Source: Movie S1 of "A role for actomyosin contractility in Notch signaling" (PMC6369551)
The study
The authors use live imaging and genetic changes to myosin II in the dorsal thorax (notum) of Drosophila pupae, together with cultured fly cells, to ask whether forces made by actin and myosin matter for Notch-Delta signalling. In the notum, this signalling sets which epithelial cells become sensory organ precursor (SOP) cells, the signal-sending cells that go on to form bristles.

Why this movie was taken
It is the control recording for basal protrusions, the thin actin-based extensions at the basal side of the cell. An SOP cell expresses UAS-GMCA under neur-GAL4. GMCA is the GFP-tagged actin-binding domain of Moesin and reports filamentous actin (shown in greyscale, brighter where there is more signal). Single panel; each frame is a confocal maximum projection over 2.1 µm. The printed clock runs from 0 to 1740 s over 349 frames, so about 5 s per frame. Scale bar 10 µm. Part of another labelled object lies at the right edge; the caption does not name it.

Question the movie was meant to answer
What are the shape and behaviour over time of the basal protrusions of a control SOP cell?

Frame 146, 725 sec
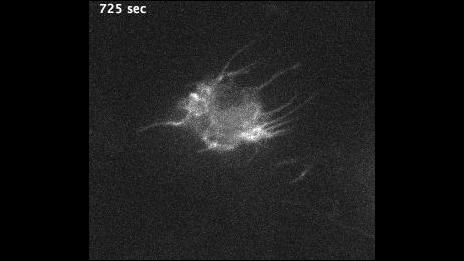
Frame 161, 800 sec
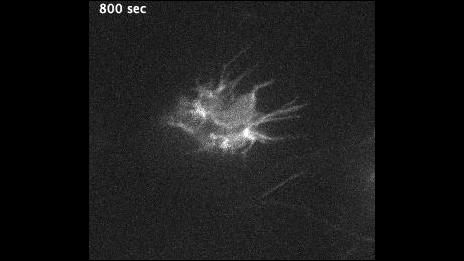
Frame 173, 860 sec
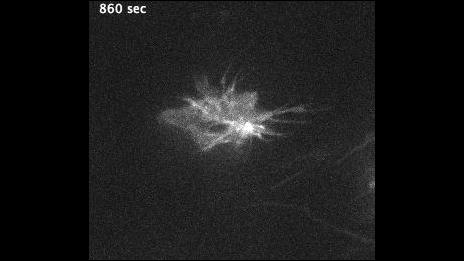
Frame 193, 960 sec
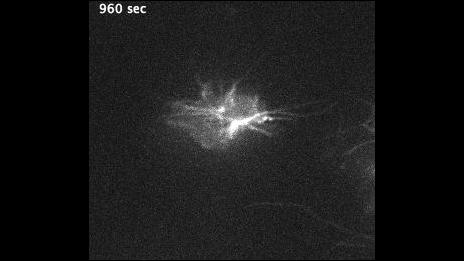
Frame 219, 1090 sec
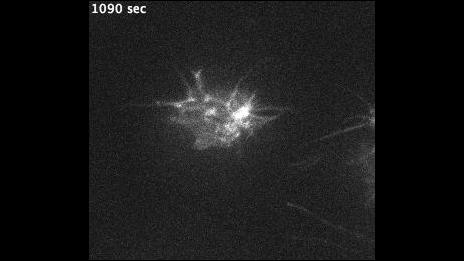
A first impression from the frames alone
A single large F-actin hub forms behind a protrusion fan, rounds up and outlives it by many minutes. Seen: from about 705 s diffuse F-actin at the base of the fan condenses. It passes through aster, bundle and fragmented states, and by about 1240 s it is a compact, rounded body at the cell margin, the strongest signal in the cell. It persists after the fan is gone (1250-1280 s), shifts inward with the retreating edge, roots new processes by 1535 s and has an adjoining focus at 1740 s. Other foci here last from tens of seconds to about 5 min. Known: filopodia usually root in cortical actin, but a single long-lived hub is not mentioned in the background. Inference: it could be an actin store fed by retracted bundles, a basal adhesion or podosome-like structure, an Arp2/3 patch, or an endocytic or contact-scar structure facing a signalling partner.

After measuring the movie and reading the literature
Actin knot stays after its protrusions withdraw
In one fly bristle-precursor cell, actin at the foot of a fan of thin basal protrusions gathers into one bright knot about 2 µm across, which is still there when the recording ends about eight minutes after the fan withdrew.

The limits come first. This is one hub in one control cell, with only an F-actin reporter. What the hub is made of, what builds it and what it does were not tested.

A sensory organ precursor in the fly notum sends thin actin protrusions from its base to reach cells beyond its neighbours. The first reader saw actin at the foot of one fan condense into a hub that outlived the fan. That holds. The fan base becomes the brightest actin site from about frame 146, and is the brightest in every frame from 236. Aster, bundles and lumps merge into one compact body about 2 µm across. It is followed for 575 s to the end. The fan's signal drops by about 55% while the hub changes by 7%. The hub's side of the cell then has no detected process for frames 236-285, although faint ones can be seen by eye at both ends of that interval. The hub therefore lasts about eight minutes after the fan, but the bare period is only about two to four. Later it moves 1.6 µm inward. Frames are not repeated and sharpness elsewhere is stable, but depth drift is not excluded, and the core is clipped.

Two claims weaken. Other foci are not all brief: an early one lasted at least five minutes. New protrusions do not start at the hub more than chance allows: 2 of 10 events, against 1.2 expected. The first one runs beside it.

The favoured explanation is an actomyosin clump. In the paper's fixed cells, bright actin at protrusion bases carries phosphorylated myosin. While the lumps merge, nearby actin moves toward the hub. The single low-myosin cell has no such body. Against this, only one of seven time windows shows hub-specific inward flow, and later flow is outward; the low-myosin movie is noisier. An Arp2/3 or adhesion focus, a fold or an aggregate remain open. A store filled by the fan fits poorly. A contact scar is untested.

The authors used this movie to measure protrusions and do not describe the hub in the passages read. Figures 3, 4, 6, 7 and S1-S4 were viewed. The nearest result is the paper's own base clumps; in cultured cells, myosin at filopodium bases goes with longer filopodium life. What is left as new is the live merging and the persistence after the fan, seen once. Many control cells with tagged myosin and deep stacks would decide it.

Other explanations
1. Focus or z-drift shaping a pre-existing basal structure (about 20%). For: cell area in the slab falls 192 to 134 µm2; the neighbour leaves and re-enters view. Against: sharpness outside the hub is flat, 8.0-9.5, and the hub is built from bundles in the plane. No z-stack, so not excluded.
2. Arp2/3, podosome-like or adhesion focus (about 15%). For: compact and long-lived. Against: nothing measured; no marker exists in this movie.
3. Folded or end-on protrusion, or GMCA aggregate (about 8%). For: rounded, clipped. Against: built from a fan base; a second focus appears beside it. Needs z-stack and FRAP.
4. Store fed by the retracted fan (low). Hub does not rise as the fan goes, and the two rise together late (r=0.82, frames 286-349). Clipping and spill-over of hub light weaken this test in both directions.
5. Endocytic or contact scar facing a partner (low, untested). It lies on the neighbour's side in this 1 cell; other neighbours are out of frame; Delta uptake in the paper appears as several small puncta (Fig. S3A).

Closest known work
Nearest: PMC6369551 (source, opened): actin plus p-MRLC clumps at SOP protrusion bases. Same place and kind. Left as new: live coalescence, and persistence after the fan withdraws, in 1 cell.
PMC6689027 (opened, passages): in cultured cells myosin IIA filaments at filopodium bases, often throughout a 240 s movie, go with longer filopodium life. Same actomyosin-base idea; single filopodia and small filaments, not one large hub.
PMC2910478 (opened, passages): filopodia link the leading edge to myosin II in melanoma cells; no persisting hub in the passages read.
PMC5454455 (opened, passages): notum basal protrusions and Rac gradient; no hub in the passages read; its movies were not viewed.
PMC10511103 (opened, passages): Scabrous and notum filopodia; no actin hub in the passages read.
PMC3104346 (abstract only): model of basal filopodia.

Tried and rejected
Re-use above chance: 2 of 10 events against 1.2 expected, not supported. Contraction throughout: supported in 1 of 7 windows only. Store-and-release: not supported. Pure focus artefact: sharpness flat, but z-drift not excluded. 'All other foci are short-lived': wrong. Peak-to-median ratio does not separate the hub from early foci. My earlier wording 'at least nine minutes' was too long; about eight fits the frames, and the protrusion-free interval is only about 2-4 min. Two scripts failed partway and were replaced; lifetimes of foci in S2 were therefore never measured, only patch areas. Literature searches match titles and abstracts only.

